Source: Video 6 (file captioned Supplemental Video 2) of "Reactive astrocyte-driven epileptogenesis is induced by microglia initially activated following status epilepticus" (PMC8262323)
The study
The authors induce status epilepticus (SE, a prolonged seizure) in male mice with pilocarpine and study microglia and astrocytes in the hippocampus afterwards, including by feeding PLX5622, a CSF1R antagonist used to deplete microglia.

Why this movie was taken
It is the control-diet (AIN-76A chow, no PLX5622) arm of that experiment. Astrocytes in CA1 stratum radiatum of acute hippocampal slices are imaged by two-photon microscopy. The grey signal is a calcium indicator, brighter when calcium rises: the text says Fluo-4AM, the figure legend GCaMP3 expressed in astrocytes. Left, "AIN-76A Cont": control without SE. Right, "AIN-76A D34": probably day 34 after SE (the legend says about 4 weeks). The panels are different slices. Scale bar 20 µm; frame interval and duration are not given.

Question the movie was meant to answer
In mice on the control diet, does astrocyte calcium activity differ between control and post-SE slices, in size or frequency of signals?

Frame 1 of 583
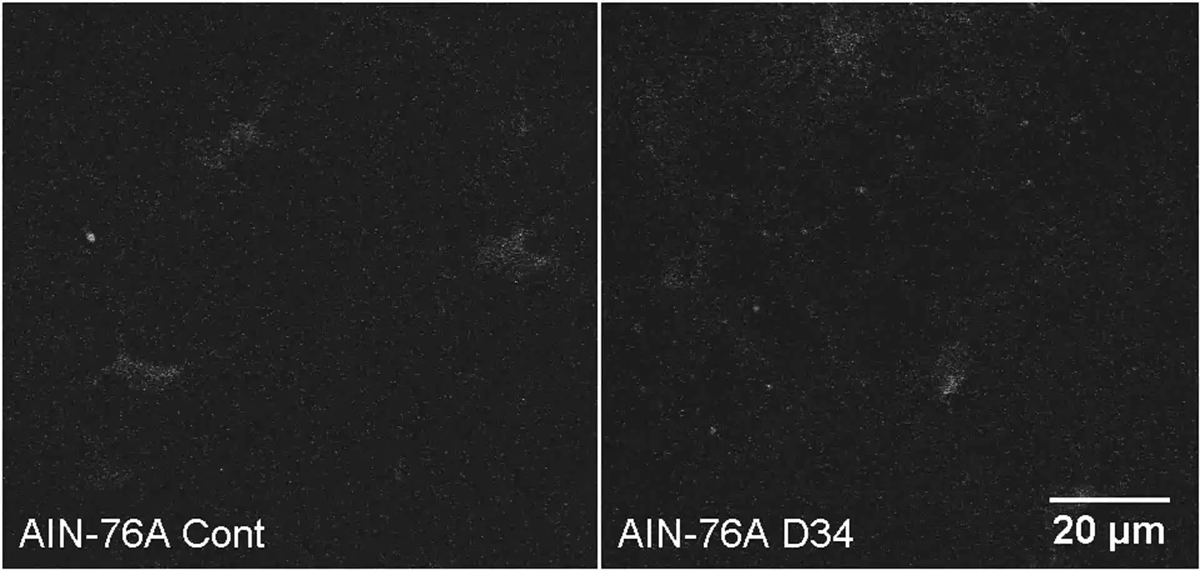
Astrocytes in CA1 stratum radiatum, the layer where Schaffer collateral axons synapse on pyramidal-cell dendrites, are near their resting calcium level in both slices. Only a few cells stand out faintly from a dark neuropil: about three dim, irregular patches 10–15 µm across in the control, probably somata with the bases of their main branches, and in the D34 slice one compact patch, a more diffuse one at the edge of the field and some fainter ones. Micrometre-sized bright points could be process microdomains or static debris; only their behaviour over time will tell.

In other work, each astrocyte fills its own territory with fine processes that contact synapses and vessels. Transmitters and ATP acting on Gq-coupled receptors release calcium from the ER through IP3R2, mainly in somata and large branches, while fine processes also draw on calcium entry across the membrane and mitochondrial efflux. After SE, astrocytes often become reactive, which could alter these sources.

The recording asks whether that past seizure leaves calcium events larger or more frequent when microglia have not been depleted. One frame cannot answer this, and baseline brightness cannot be compared safely between slices, because it also depends on indicator level and depth.

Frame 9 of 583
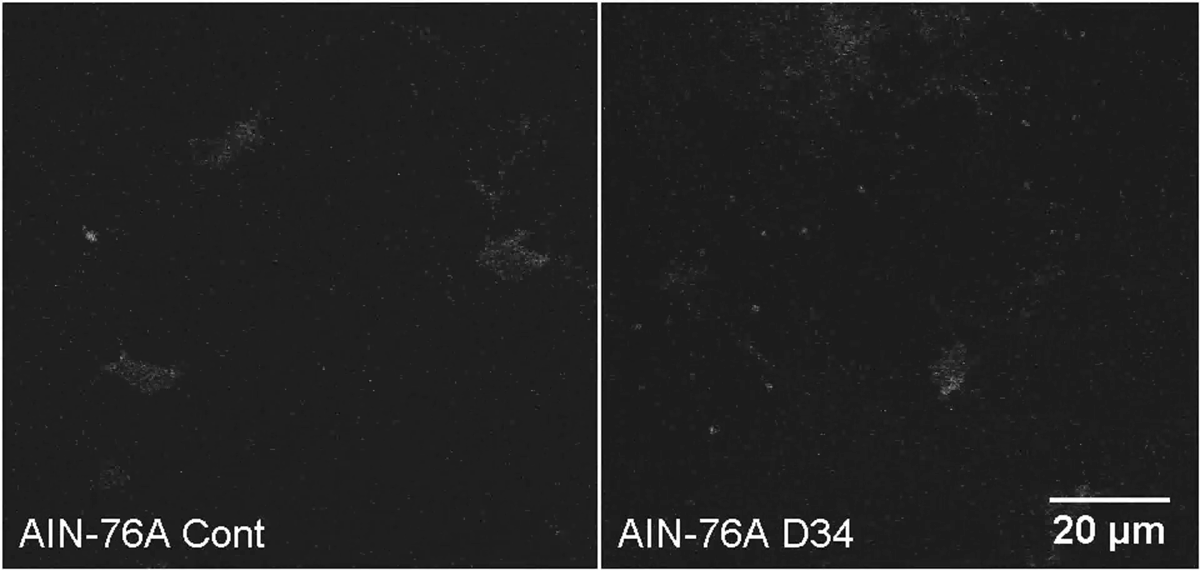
Astrocyte somata in both slices stay near resting calcium. The three control cells and the compact D34 cell keep their brightness and outline within frame-to-frame flicker, so no cell shows the sustained whole-soma rise expected of large IP3-driven ER release.

The clearest signal is in the control slice, along a process of the soma nearest the slice's edge. It began at frames 2–3 as a small spot about 19 µm from that soma, and by now a branch-like patch lies only about 10 µm away, while the soma does not brighten. A signal moving inward along a process is probably a local event, fed by calcium entry or a small store release that has not reached the soma. It is dim, and whether the process belongs to that cell is unclear.

Several bright points in both slices hold their positions throughout, which favours static structures or debris over microdomain activity. No difference between control and post-SE tissue is visible yet.

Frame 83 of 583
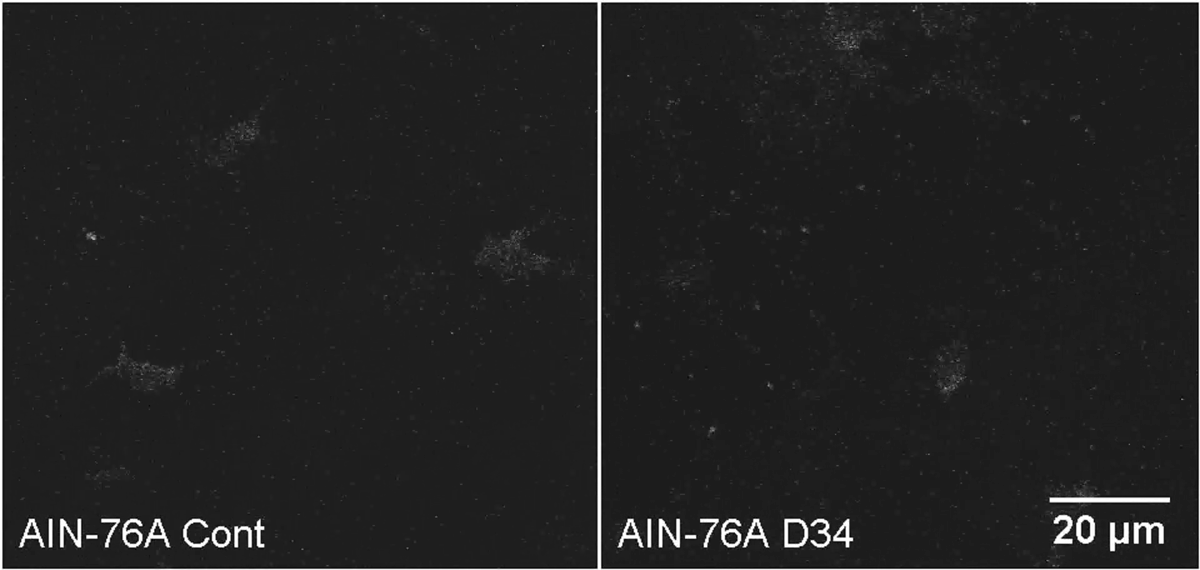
Three astrocytes in the post-SE slice fired calcium transients within about ten frames of each other, while the control cells showed only small, local signals. The edge-of-field D34 astrocyte and the cell beside the scale bar, about 85 µm apart, rose almost together at frames 35–38 and peaked near 41; the second lit its thick lower branch first and its soma 2–3 frames later. A fainter neighbour about 50 µm from the edge-of-field cell followed, its branch near 41 and its soma near 45, peaking at 48. All were low by 58 except a residue in the edge-of-field soma, and all are near baseline now. The compact D34 soma and the static points did not change, which argues against a focus or brightness shift.

Involvement of soma and branch suggests IP3-driven ER release. Near-synchrony of two distant cells could come from a shared burst of transmitter or ATP, from coupling through gap junctions, or from chance.

In the control, the process signal was strongest near its soma at frame 19 and gone by 23, without somatic brightening. Other local patches appeared near 26, about 15 µm from another soma, and near 67, about 25 µm from the nearest soma. One cluster of larger post-SE events is suggestive but does not establish frequency.

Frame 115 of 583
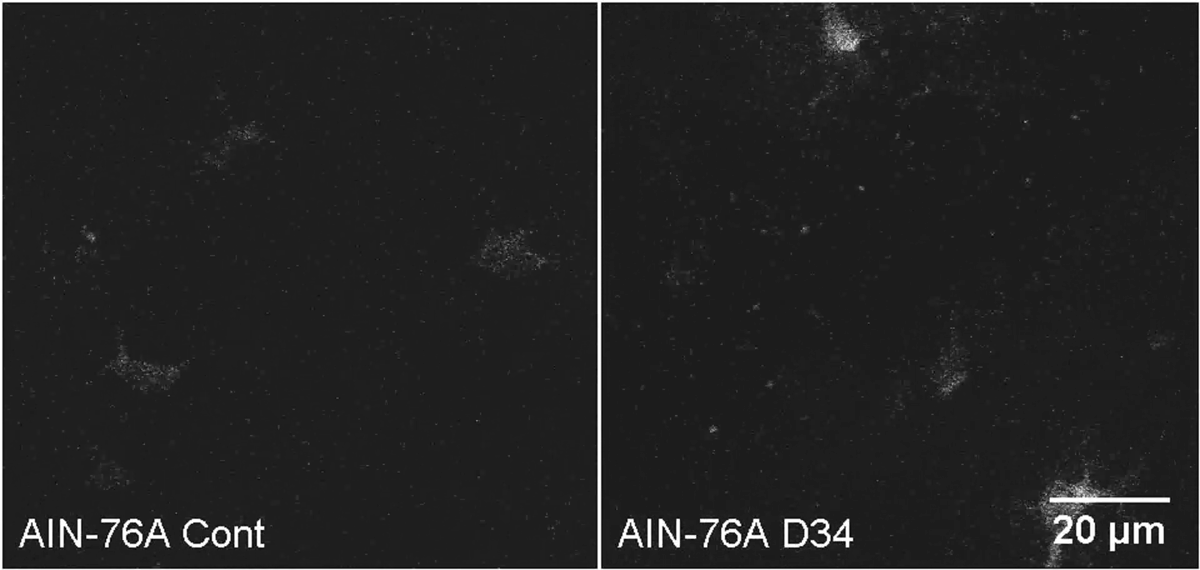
Two post-SE astrocytes that took part in the earlier event have fired again, now more clearly one after the other. The cell beside the scale bar was at rest at frame 104; its thick lower branch rose at about 107 and its soma at 109, and by now its signal has strengthened in the soma and reached several branches. The edge-of-field astrocyte, about 85 µm away, was still near baseline at 110 and has only now brightened strongly at its soma. Soma and branch recruitment again fits store release, probably through IP3 receptors, and a second rise shows these cells can recover and respond again.

The compact soma between them has not risen clearly, though a faint branch now extends about 10 µm from it. That gives little support to a simple wave passing from cell to cell, but a route outside the focal plane, or separate triggers, remain possible.

In the control, one soma's branch lit faintly near frame 97–99 and was gone by 104; the somata stayed at rest. Larger events have now recurred only in the post-SE slice, still a sample of one slice per condition.

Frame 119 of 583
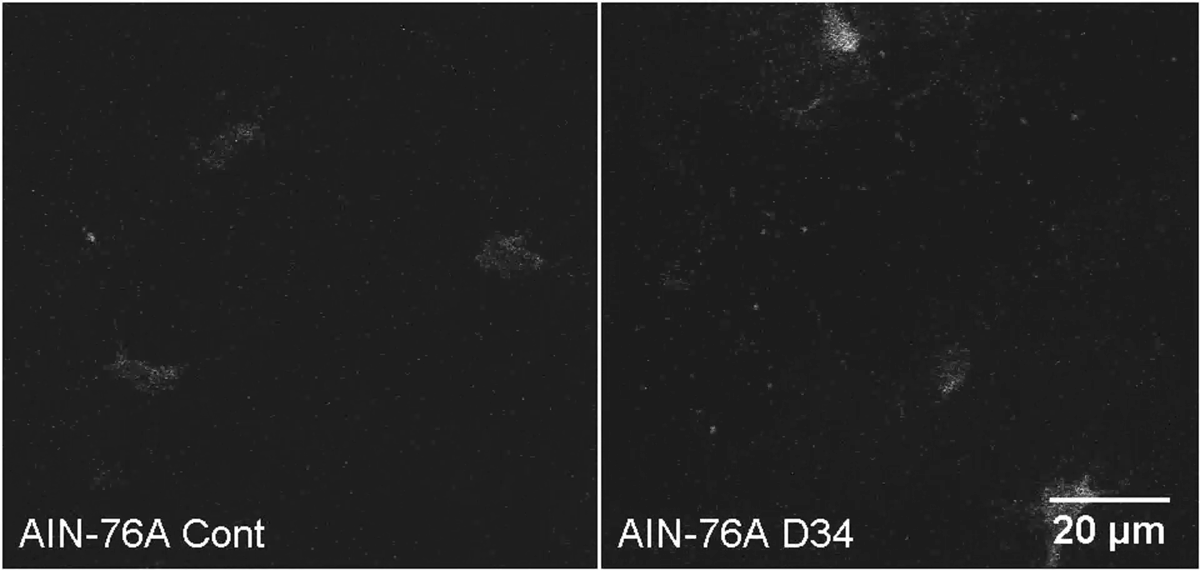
The two active post-SE astrocytes are now in different phases of their transients. Calcium is falling in the cell beside the scale bar: its soma and branches stayed bright through about frame 117, then the soma dimmed and most of the fine branches dropped out of view. SERCA pumps refilling the ER and export across the plasma membrane probably drive this. Thin branches may clear faster because of their high surface-to-volume ratio, or may simply fall below detection first.

The edge-of-field astrocyte, which fired later, still has a bright soma. A process about 13 µm from it brightened by frames 116–117, and faint processes now show on both sides. The signal probably spread outward from soma to branches, although a separate process event is possible.

The branch I described on the compact soma was gone by frame 116, so it was a very brief local signal or noise, which weakens it further as a relay between the two cells. The control somata remain at rest.

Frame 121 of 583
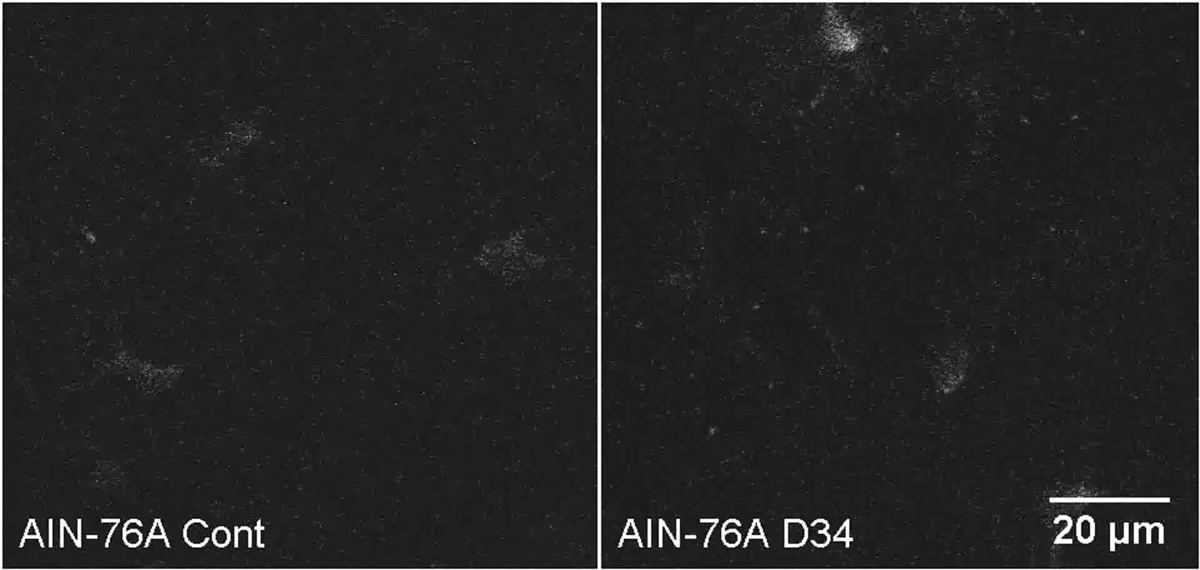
Calcium clearance is nearly complete in the post-SE astrocyte beside the scale bar. Its soma and the thick branch below it dimmed stepwise over two frames, leaving a small residual patch on one side of the soma. After at least seven frames of high signal (110–117), the cell has lost most of it in about four, so release probably stopped and SERCA and plasma-membrane export now dominate.

The edge-of-field astrocyte, which fired later, has begun to decline too, but unevenly: its soma has lost only about a fifth of its rise, while its process about 13 µm away had lost nearly half by frame 120. A uniform fall below detection would not do this; faster clearance in the thin process or the end of a separate local event fits better. The noise texture also shifts in this frame, so the faintest processes are hard to judge.

The compact post-SE soma and the control somata stay near rest, so each decline reflects clearance in a cell that had fired.

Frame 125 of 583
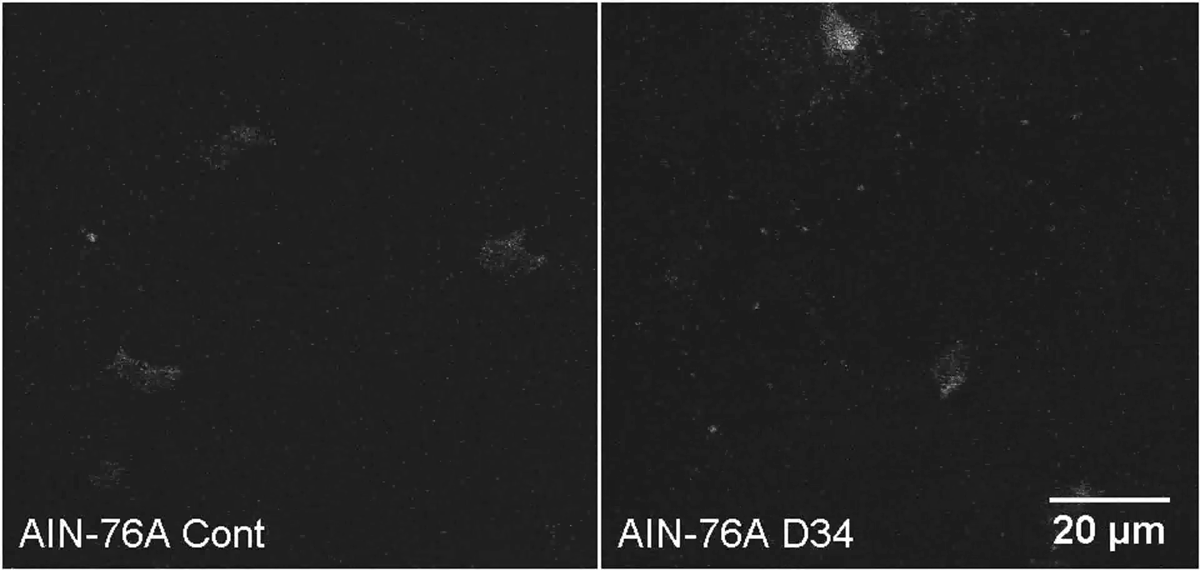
The two post-SE astrocytes have now separated clearly: the cell beside the scale bar is back near resting calcium, while the edge-of-field cell still holds roughly three quarters of its somatic rise. In the first cell, the residual patch shrank by about frame 123 to a small spot on the soma, as expected if release has stopped and pumps are removing the last of the excess calcium.

The edge-of-field soma has been high since about frame 112, already longer than its neighbour's roughly ten-frame event, and it has sloped down from its peak at 116 instead of holding a plateau. A slow slope fits declining IP3-driven release or slower clearance, and makes saturation of the indicator unlikely. Its process about 13 µm away persists only as a faint, flickering trace, and because background speckle also fell in both slices, I would not read further clearance into that.

The compact post-SE soma and the control somata remain at rest, so no new event has begun.

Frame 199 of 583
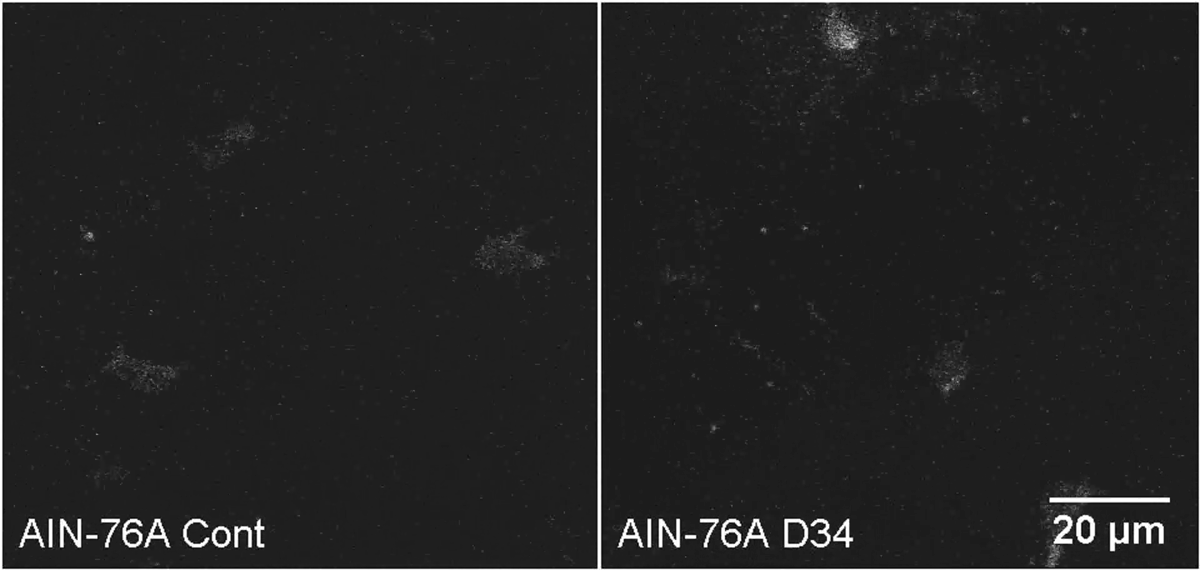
The edge-of-field post-SE astrocyte cleared its long transient and has now fired a third time. Its soma stayed above half-height for about 17 frames (112–129) and was near rest by 137. It stayed low through 174; at 187 a process about 12 µm away lit while the soma rose only modestly, and now the soma is bright and that process has faded. In the two earlier rises this process followed the soma by about three frames, so its small lead here could be a local trigger or a shared input. The three rises peaked near frames 41, 116 and 192, suggesting repeated store discharge and refilling.

The compact post-SE soma, quiet until now, fired too: it brightened from about 138, roughly doubled its signal over background by 142 and was back near rest by 150, while both neighbours were low. A smaller, shorter transient without its neighbours points to a trigger of its own.

The cell beside the scale bar has begun to brighten again, mainly in its thick lower branch. This time its partner rose first, so the earlier order is not fixed.

Separate post-SE process patches flashed near 150 and 193. The control slice showed one clear local patch, near 173, at the site about 15 µm from a soma that was active near 26, with its somata at rest.

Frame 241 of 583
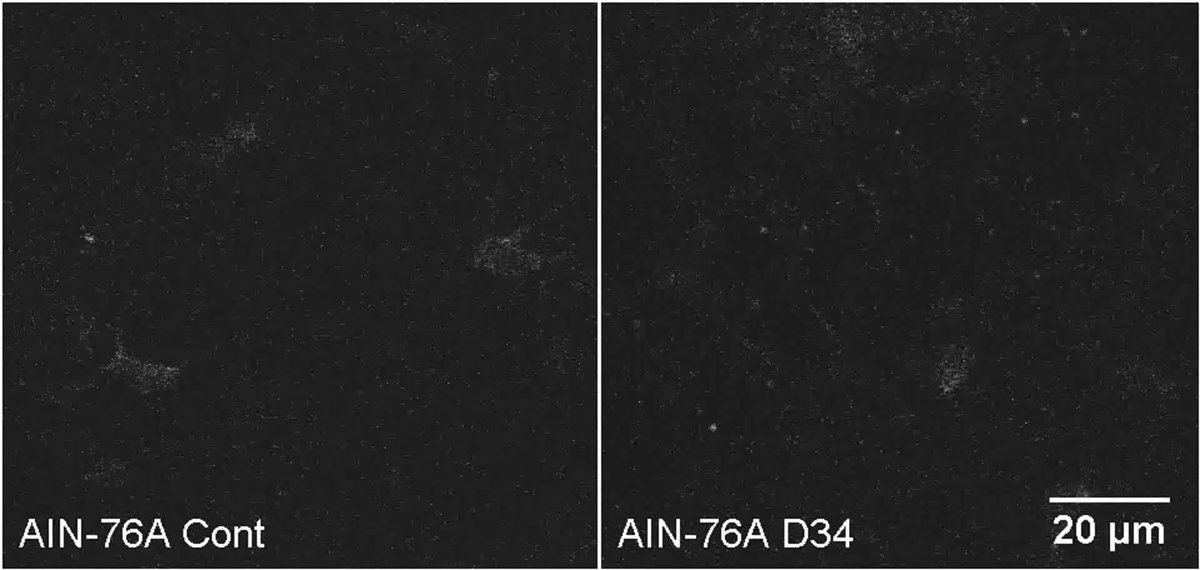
Both active post-SE astrocytes completed a third calcium transient and are back near rest. The cell beside the scale bar went from a signal mainly in its thick lower branch to a bright soma by frame 200, with several fine branches by 206, so calcium probably spread from branch to soma, with IP3 receptors amplifying release. Only a residue remained at 213, a fast clearance like its previous one. The edge-of-field soma, which had risen first, was still at about half its rise at 206 and low by 213. The order is therefore reversed from the second event, yet the two cells again fired close together; shared input or weak coupling outside the focal plane could explain that, with local readiness setting who leads, and so could chance. The compact soma between them stayed unchanged.

After 220, only brief local patches appeared in the post-SE slice, so these stores may be refilling. In the control, a diffuse patch flashed at 219, and another is now faintly visible about 10 µm from a soma, though background speckle has risen in this frame. A fourth, very dim control cell, probably a soma, also brightened at 224–230 together with a short process. This is the first sign of somatic calcium in the control, and it is far weaker than the post-SE transients.

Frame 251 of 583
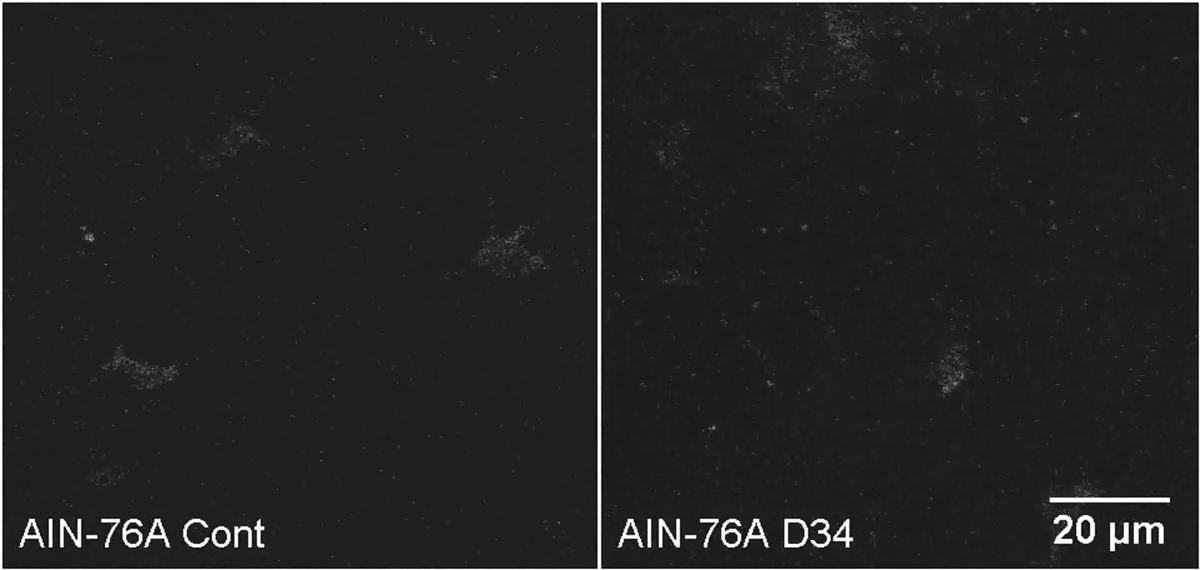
The edge-of-field post-SE astrocyte shows only local activity so far, not yet a fourth somatic rise. A diffuse patch about 14 µm from its soma appeared by frame 248 and persists through 251, while the soma is within a few percent of rest. The patch lies near, but not on, the process that lit at 187, and that process is still dark. It could be entry or small release in fine branches ahead of a somatic discharge, or a local event that stays there; timing alone, about 60 frames after the last rise, means the store may be nearly refilled.

Another post-SE process site, about 35 µm from the edge-of-field soma, stands out briefly at 250–251; the same site was active near 150 and 231, so it behaves as a recurrent microdomain. The lower branch beside the scale bar is at its resting level. No post-SE soma has risen.

In the control, the patch near the soma faded after 241 with at most a trace at 244, and all somata stay at rest.

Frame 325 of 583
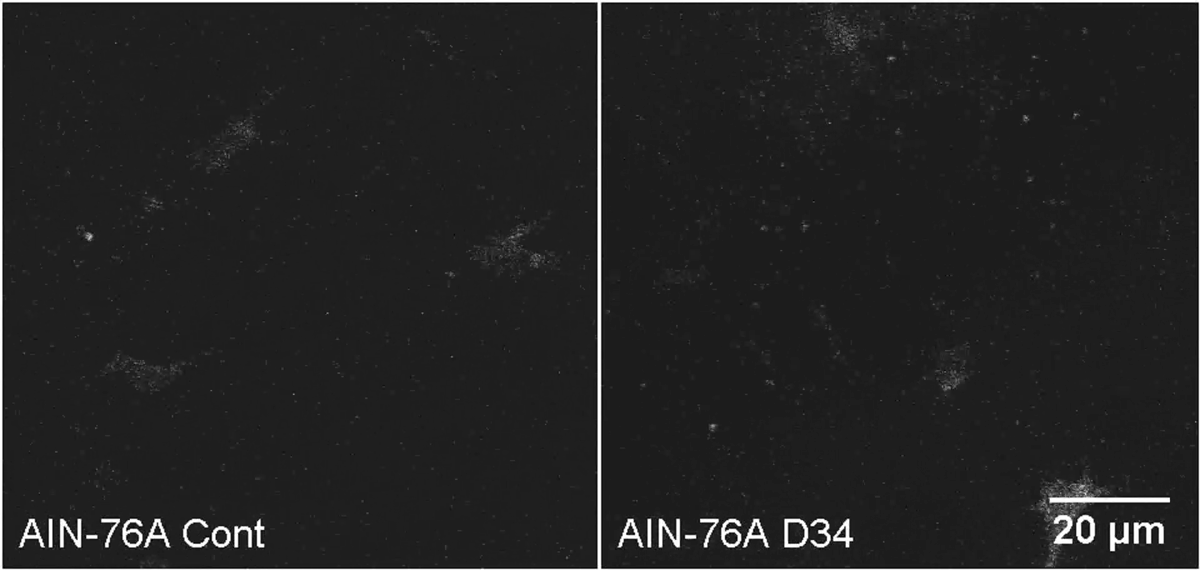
Astrocytes fired in both slices in this interval, including the first strong somatic event in the control. A control process about 15 µm long lit at 299–300 where it joins its soma and stayed bright; the soma followed at 306, peaked at 308 with its signal over background roughly tripled and a branch on its other side faintly lit, and was back near rest by 312. Process calcium recruited that soma after about seven frames, probably through IP3 receptors, so whole-cell discharge is not unique to tissue after SE. Its somatic phase was short, about four frames.

In the post-SE slice, the edge-of-field astrocyte fired a fourth time, rising at 257–258, peaking at 262 and low by 288. Its process 12 µm away lit at 260–262, after the soma, so the process did not trigger this rise. The compact soma fired a second, smaller transient at 257–263 alongside it. The cell beside the scale bar followed with a full transient, lower branch first at 265 and soma at 267, peaking at 271 and cleared by 278. It fired again from about 316 in the branch and 319 in the soma, peaked at 322 and is already declining. Its partner is at most slightly raised.

Three post-SE cells firing in turn over about ten frames fits shared input or slow signalling, but separate cycles that happened to coincide would look the same. The edge-of-field cell's rises remain roughly 70–75 frames apart.

